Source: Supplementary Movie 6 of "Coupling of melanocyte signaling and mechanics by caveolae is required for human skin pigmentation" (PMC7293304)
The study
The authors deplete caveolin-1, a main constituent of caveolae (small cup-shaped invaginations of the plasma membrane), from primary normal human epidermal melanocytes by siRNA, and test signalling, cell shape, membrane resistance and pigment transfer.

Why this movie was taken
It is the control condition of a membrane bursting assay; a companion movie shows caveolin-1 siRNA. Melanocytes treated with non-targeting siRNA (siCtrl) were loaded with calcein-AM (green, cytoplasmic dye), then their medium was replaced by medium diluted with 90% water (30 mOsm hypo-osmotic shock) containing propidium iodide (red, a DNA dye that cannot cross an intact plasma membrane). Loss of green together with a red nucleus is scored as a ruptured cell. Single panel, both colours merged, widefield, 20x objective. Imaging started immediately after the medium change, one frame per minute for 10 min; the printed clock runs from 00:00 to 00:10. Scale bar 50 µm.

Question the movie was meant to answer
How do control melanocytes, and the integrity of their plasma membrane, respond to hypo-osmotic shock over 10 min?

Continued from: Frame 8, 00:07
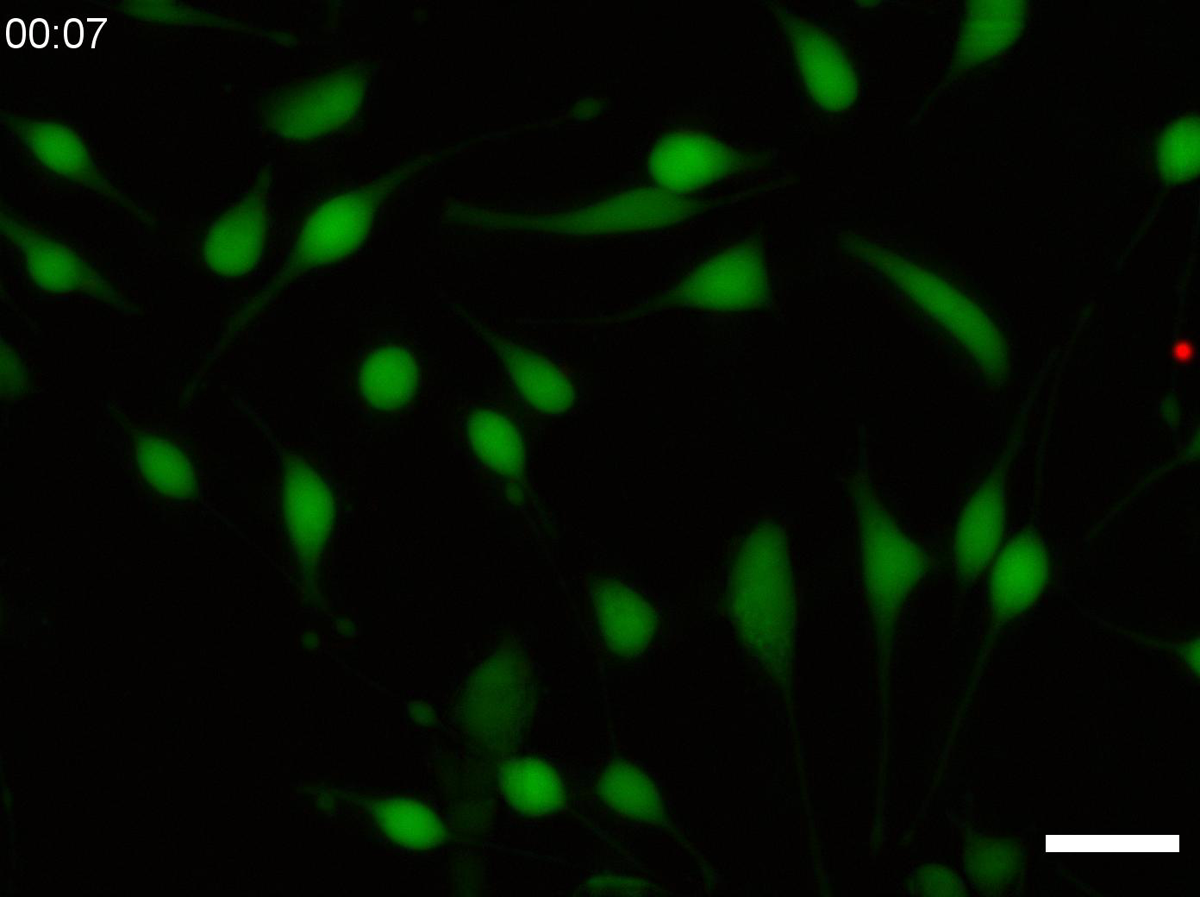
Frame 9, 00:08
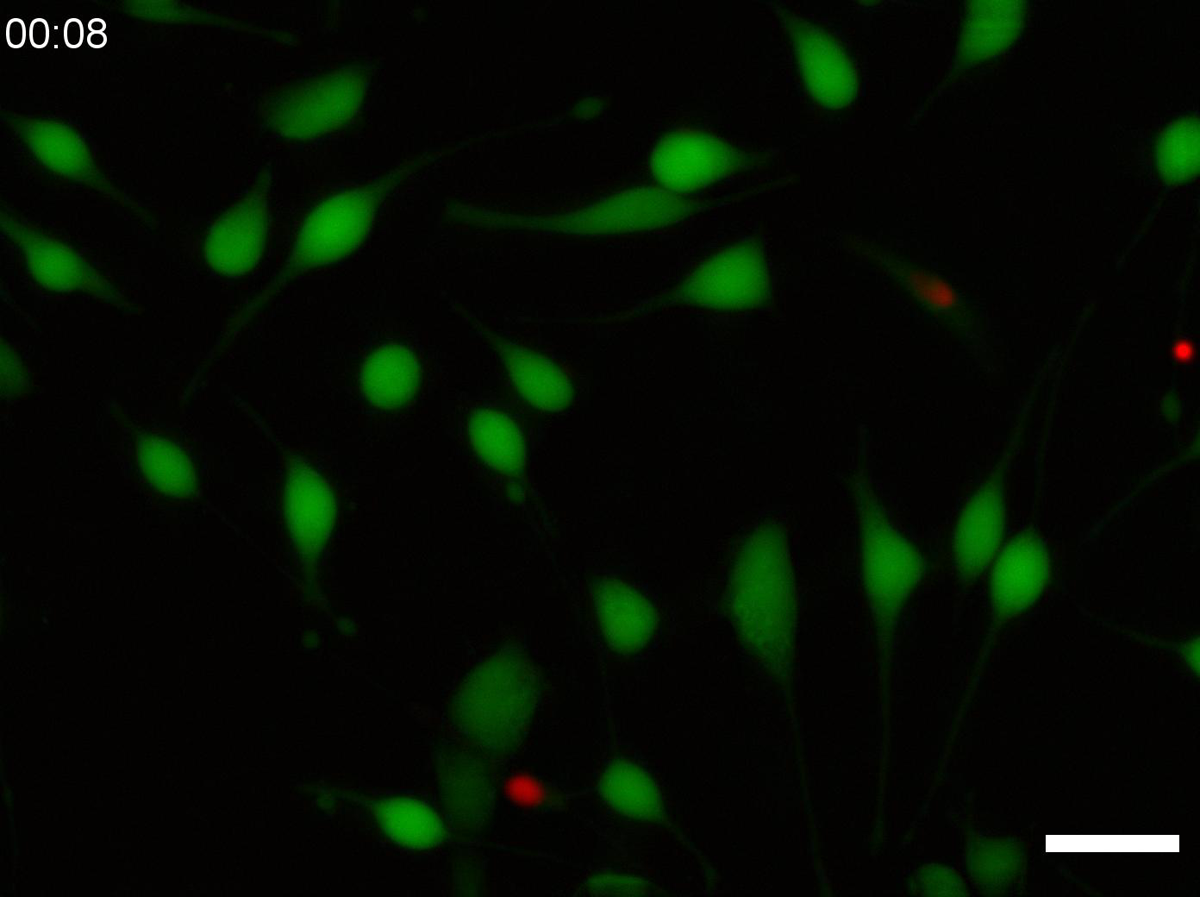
Two melanocytes have now ruptured, the first failures since the shock began: the curved spindle cell and the compact cell beside the pale one have lost nearly all their calcein, and each shows a propidium-positive nucleus. Both were bright a minute ago, so their barriers failed abruptly. They had reached this point differently. The compact cell had rounded up almost fully, whereas the curved cell had hardly changed shape, so degree of rounding alone does not predict failure. Delayed tearing could follow exhausted membrane reserve or a weakened cortex, though neither is visible here.

The spindle cell keeps a faint outline and its nucleus stains weakly and unevenly, suggesting that it tore later or less widely than the compact cell. The nearer bead on the compact cell's own long dendrite emptied too, while the bead at its far tip still holds dye, so the thread between them probably slows drainage. The small body above the compact cell's neighbour gains the faintest propidium trace over its nucleus.

The pale cell widens sharply and its visible calcein rises by about a third, its nucleus still unstained, which weakens the case for lasting leakage. The change coincides with rupture of the cell whose dendrite crossed it. Mechanical release, return of dye from beyond the field or a focus change could explain it.

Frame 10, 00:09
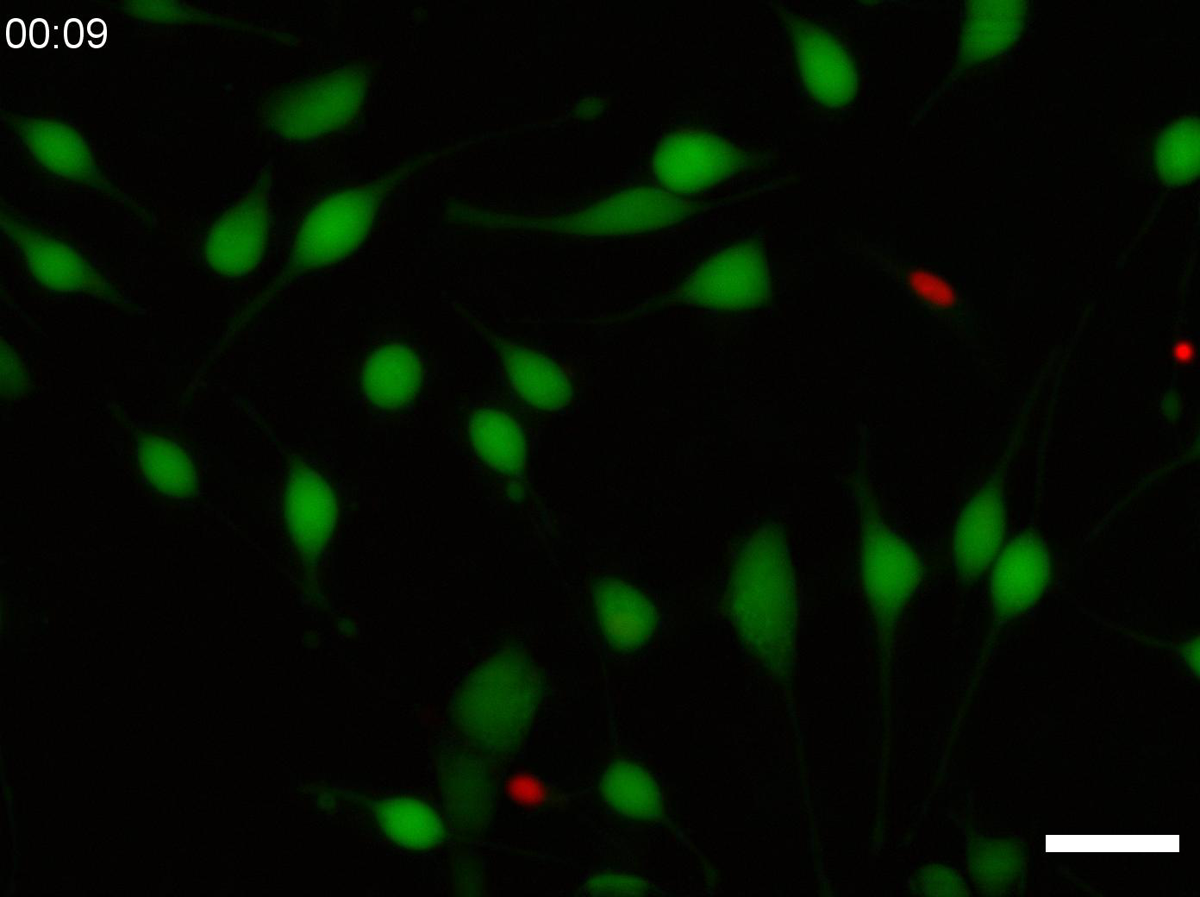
The ruptured spindle melanocyte is finishing its collapse as a barrier: its last calcein has nearly drained away, while propidium iodide, weak and patchy a minute ago, now fills the whole oval nucleus brightly. This supports the idea that it tore just before the 8 min frame. The two dyes are similar in size, so the lag probably reflects the time propidium iodide needs to enter and bind DNA. The continued loss and uptake show that the tear did not reseal quickly. The compact cell's nucleus hardly changes, as expected if it was already near full staining.

The bead at the far tip of the compact cell's dendrite now fades, a minute after the nearer bead, so the ruptured cell's dye is probably draining along the narrow dendrite. A bead beside it, from an intact spindle cell, stays lit.

No other melanocyte has emptied, but two show early leaks. The small body above the compact cell's neighbour keeps its calcein while the propidium signal over its nucleus becomes distinct, and one of the paired spindle cells gains a very faint nuclear trace without losing calcein. Such traces suggest small openings that admit a little propidium iodide before the cell visibly empties. The pale cell still holds dye.

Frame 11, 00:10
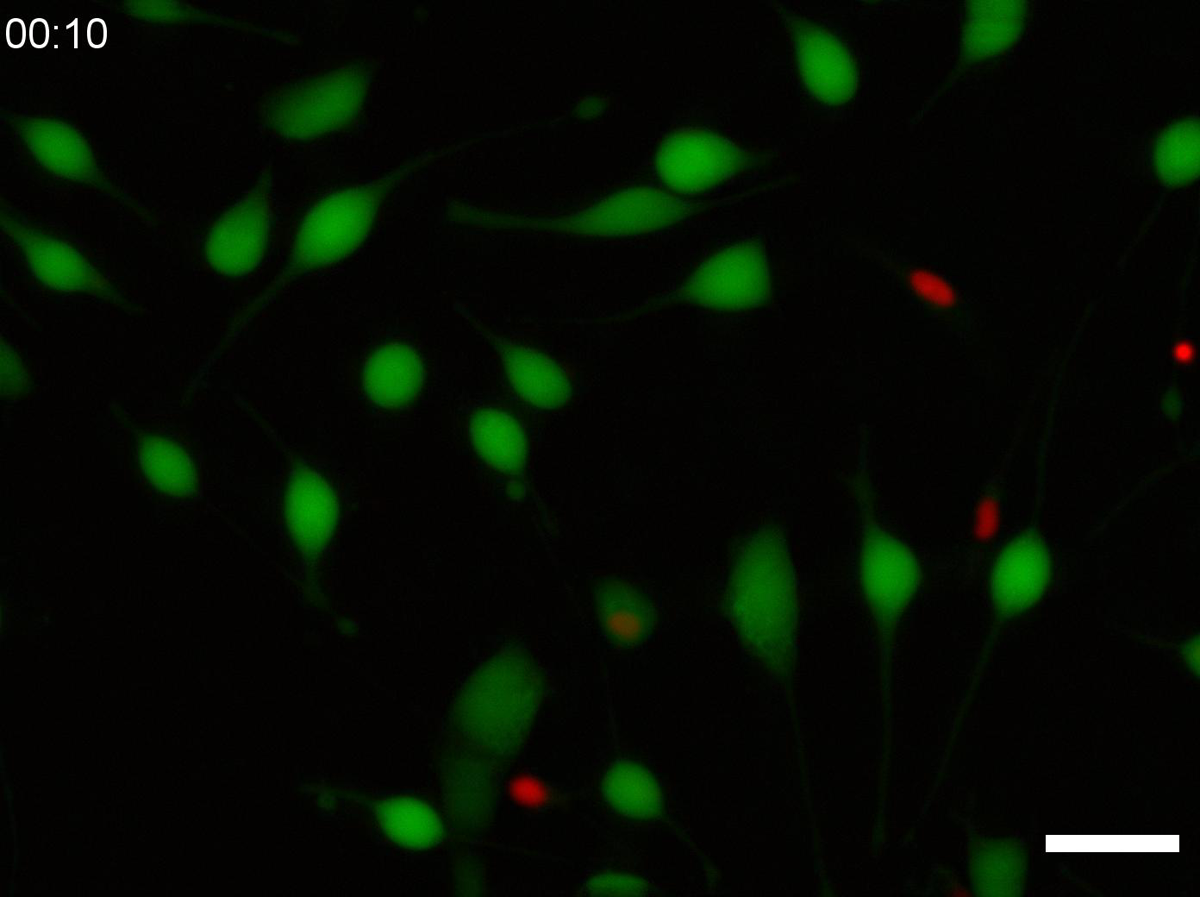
Rupture is now spreading through a minority of the melanocytes. The paired spindle cell that carried a faint propidium trace a minute ago has failed, losing nearly all its calcein and gaining a bright nucleus. A small leak therefore seems to have come before the large tear. Its close neighbour stays bright and excludes propidium iodide, so failure depends on each cell's own membrane reserve, cortex and swelling. A cell at the bottom edge has also emptied, with propidium signal beside its former position, and a process entering from the right edge has faded together with the visible end of its body, so that cell probably leaked too.

The small body is confirmed as permeable: its nucleus stains clearly, and about half its calcein has gone within the minute. This slower exchange suggests a smaller or partly resealing tear. Two more cells, the compact cell's neighbour and one at the right edge, keep calcein but show the first weak propidium signal, so they may be starting to leak.

Failures cluster after 7 min, fitting delayed tearing under sustained tension. Most control melanocytes nevertheless remain sealed at 10 min, including the nearly spherical and pale cells. Caveolae may contribute to this tolerance, but only the caveolin-1 siRNA comparison can test that.

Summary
Hypo-osmotic medium drives water into the melanocytes. Survival depends on solute loss, cortical restraint and enough spare membrane to keep tension below tearing. At 0 min nearly all cells are slender and calcein-filled; one nucleus is already propidium-positive. By 1 min bodies bulge and thin dendrites bead. Widening then slows, but shape change does not stop: most spindle and triangular bodies keep rounding to the end, fastest between about 3 and 6 min, while their processes thin. Among 17 measured bodies the median width-to-length ratio rises from 0.33 to 0.45 by 2 min and 0.72 by 10 min. The curved spindle cell barely rounds.

No new rupture appears through 7 min. At 8 min the curved spindle cell and a compact, well-rounded cell have emptied, with propidium-positive nuclei. By 10 min one of the paired spindle cells has also failed, a small body has become permeable but keeps some calcein, and a bottom-edge cell has emptied with propidium signal beside it. Most other cells stay sealed yet swollen, with no visible return to their starting shape.

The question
Control melanocytes swell within a minute, round progressively and mostly keep their plasma membrane intact for 10 min. Failure is delayed: no new rupture through 7 min, two at 8 min, and five permeabilised cells among about 33 at least partly in view by 10 min. A further right-edge cell probably leaked, and two calcein-filled cells show the first weak propidium signal. The movie answers the question clearly for timing and overall tolerance, but only partly for frequency, since it is one field and failures were still accumulating when it ended. In the companion field with caveolin-1 siRNA, the first clear new rupture comes at 6 min and about 20 nuclei are newly stained by 10 min. That supports a protective role for caveolin-1, but replicates are needed. Neither movie shows caveolae; flattening is known in other cells under hypo-osmotic tension [PMC5552771], yet such buffering has not been proved to be their only protective action [PMC5640515].

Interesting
First, the round cell grows about 1.3- to 1.4-fold in diameter with its total calcein nearly constant. If spherical, it gains roughly 1.7- to 1.9-fold apparent surface, far beyond bilayer stretch. It probably unfolds membrane or adds some by exocytosis. Its volume, up roughly 2.3- to 2.7-fold, remains below the many-fold rise expected of a free osmometer, fitting solute loss. Confidence is moderate because height is unknown. Confocal volume imaging, membrane capacitance and electron microscopy of folds and caveolae would test this.

Second, several bodies first swell as a local dome or side lobe, which later merges into an evenly rounded body: the broad cell's dome peaks at 2 min and has spread by 4 to 5 min, and the round cell's lobe merges at 5 to 6 min. The cortex may detach or yield locally before the whole cell deforms. The change is clear, the cause uncertain; the dome could also reflect nuclear swelling. Actin, membrane and nuclear reporters, with myosin inhibition, would separate these.

Third, failure may begin as a small leak. One paired spindle cell shows a faint propidium trace at 9 min, still full of calcein, and empties by 10 min; the small body leaks over about two minutes. Others empty with no warning at this frame rate. Small tears that sometimes enlarge would explain this; partial repair is possible, and caveolar endocytosis helps repair wounds in other cells [PMC3776555]. Confidence in repair is low. Faster, longer imaging, calcium removal and a second impermeant dye added later would test it.

Fourth, the pale cell loses about a fifth of its visible calcein between 2 and 7 min, then abruptly widens and regains it at 8 min, just as the cell whose dendrite crossed it ruptures. Mechanical release, dye returning from beyond the field or a focus shift are possible; volume imaging during laser rupture of one neighbour would separate them.

